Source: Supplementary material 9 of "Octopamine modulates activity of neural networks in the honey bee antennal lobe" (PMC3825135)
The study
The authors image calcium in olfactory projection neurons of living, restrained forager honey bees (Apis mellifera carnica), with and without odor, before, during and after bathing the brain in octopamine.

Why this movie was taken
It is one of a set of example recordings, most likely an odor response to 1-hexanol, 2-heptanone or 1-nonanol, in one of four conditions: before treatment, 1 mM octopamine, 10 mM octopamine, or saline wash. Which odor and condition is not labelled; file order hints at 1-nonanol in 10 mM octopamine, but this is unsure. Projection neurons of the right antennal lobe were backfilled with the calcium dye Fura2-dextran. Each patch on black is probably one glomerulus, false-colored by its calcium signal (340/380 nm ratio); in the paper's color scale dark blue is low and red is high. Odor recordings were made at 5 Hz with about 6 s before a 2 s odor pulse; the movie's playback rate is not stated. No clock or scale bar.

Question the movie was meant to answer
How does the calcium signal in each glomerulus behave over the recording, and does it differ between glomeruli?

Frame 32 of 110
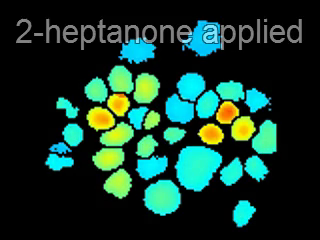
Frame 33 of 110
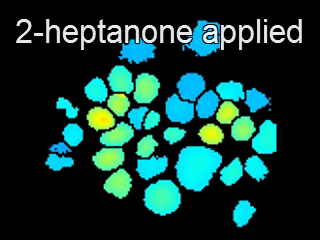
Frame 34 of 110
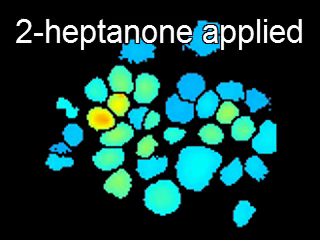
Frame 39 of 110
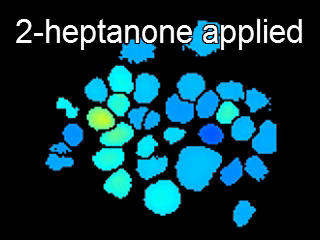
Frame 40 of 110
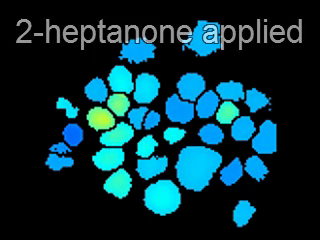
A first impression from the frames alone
This glomerulus goes low after both its odor response and its spontaneous burst, and deeper after the weaker event. It is among the strongest at odor onset (32), then is the lowest in the lobe by 39, with odor still labelled. Its spontaneous burst (peak around 71-74) is followed by a low phase at 78-87. Two events with different triggers end the same way, which suggests a property of this glomerulus: calcium-activated potassium current, a dedicated inhibitory loop, or receptor afterdepression. The burst is about half the height of the odor response (notes), yet its low phase looks deeper and longer. Low phases that simply scale with the preceding calcium load would give the opposite. Continued odor drive may have masked the first one. Another low at 109 has no burst before it in the frames shown, so the low phase may sometimes arise alone.

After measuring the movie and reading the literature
One glomerulus dips after one spontaneous burst
In this bee brain recording, one smell-processing unit really falls below its resting calcium level for about 2.5 seconds after a spontaneous burst, but across five movies only 3 of its 7 testable bursts and odor responses are followed by a dip, the largest burst is not, and some dips have no visible burst before them.

The tests this claim most needs were not possible here: averaging many bursts in the 125 s background recordings, comparing with untreated brain, and blocking inhibition or potassium currents. The count that could be made goes against it: 3 of 7 testable events of this glomerulus are followed by a low run (2 of 4 spontaneous bursts, 1 of 3 odor responses).

Labels in the movie say 2-heptanone in 10 mM octopamine. The glomerulus (ROI 23, above right of the largest one) was turned from color into a trace. It jumps with the odor at frame 32, has a spontaneous burst about half as tall at frames 70-75, then spends frames 76-89, about 2.5 s at the stated 5 Hz, clearly below rest. It is the lowest glomerulus in every frame from 77 to 89 while its neighbours stay flat. That part is seen.

The odor half is weak. The trace drops only slightly under rest for about three frames, no further than before the odor, and it had already been lowest twice in the quiet period.

In four other odor movies with the same glomerulus map, both nonanol responses outlast any undershoot. After 2-heptanone in 1 mM octopamine there is no low run, and the largest burst, at frame 85, has none either. After hexanol in 10 mM it goes low about two seconds after the odor label, with two other glomeruli. A burst early in the nonanol 1 mM movie is followed by a shallow low. Four of eight low runs have no visible burst or odor before them, two of these near a movie's start. This leans toward the first reader's own refutation test. 'Deeper after the weaker event' fails too: the hexanol low is nearly as deep as the one here.

Something may remain. ROI 23 ends bursts lower than other glomeruli (p 0.002 to 0.018), but only one of four is clearly low, at a looser threshold only four of seven are below baseline, and the choice was post hoc in one bee.

The likeliest account is ordinary: octopamine makes projection-neuron calcium fluctuate more, and at 10 mM sit lower, as the paper reports, and this glomerulus is restless. Cause is untested. Inhibition after excitation is known in bee and moth projection neurons. Fig. 3a plots 2-heptanone traces with low streaks and notes long-lasting inhibition; I found no burst-aligned analysis in the text read.

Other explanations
1. A genuine but inconstant post-burst depression of this glomerulus (calcium-activated potassium current, feedback inhibition or receptor-neuron depression), about 30%. FOR: mean after the burst is below local baseline in 3 of 4 bursts of at least +0.10 (-0.103, -0.038, -0.027, +0.010); other glomeruli average +0.044 (n=24, none below -0.05); label permutation p=0.00215, and 0.002-0.018 over four thresholds with and without lobe-median subtraction. AGAINST: only 1 of 4 is below -0.05; at the +0.08 threshold 4 of 7 are below baseline and 3 are above (+0.061, +0.010, +0.036); after lobe-median subtraction the frame-52 burst is only -0.010; the ROI was chosen after the fact; events in other ROIs are not independent; one bee.
2. Odor-specific offset inhibition, about 5%. FOR: after hexanol ROIs 7 and 11 also go deep. AGAINST: cannot explain the spontaneous case.
3. Movement, bleaching, cross-talk or display artefact, about 5%. AGAINST: single ROI, neighbours flat, trace recovers around frames 89-95. Residual extraction error cannot be excluded.
'Deeper after the weaker event' as a rule fails: in hexanol 10 mM a +0.44 response is followed by -0.133, nearly the same as -0.141 after the +0.20 burst, and the +0.27 burst has none.

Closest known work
Nearest, PMC11377060 (opened): fast calcium imaging of honey bee projection neurons, with classes of odor excitation followed by post-stimulus inhibition (group 5) and brief excitation followed by inhibition (group 8). Same cells and sign; differs in being odor-evoked and averaged, without spontaneous bursts or octopamine. What is left: a single calcium low after a spontaneous burst in one bee.
PMC5774781 (opened): introduction lists 'bursts with a post burst hyperpolarization phase' among honey bee projection-neuron response patterns; discusses calcium-dependent potassium currents. Electrical, not a seconds-long calcium low.
PMC4781831 (opened): moth projection neurons show about 1 s of suppression after each vigorous odor response; here about 2.5 s, after a spontaneous burst.
PMC3163580 (not opened, seen): spontaneous bursting in the Manduca antennal lobe.
PMC3825135 (opened): the source.

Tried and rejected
'Lowest in the lobe' as evidence at frame 39: rejected, because ROI 23 is also lowest at frames 12 and 26 before odor. Drift, focus or bleaching: rejected, neighbours and lobe median flat. Depth inverse to event size: rejected by hexanol and by the frame-85 burst. A z value from a check (about -12, assuming nearly independent noise) was not used, because the same trace has other low runs. MOESM17, opened as a spontaneous-activity test, is raw fluorescence and was not measured. First segmentation failed on a missing module. Not runnable here: burst-aligned averages over many bursts, receptor block, intracellular recording.

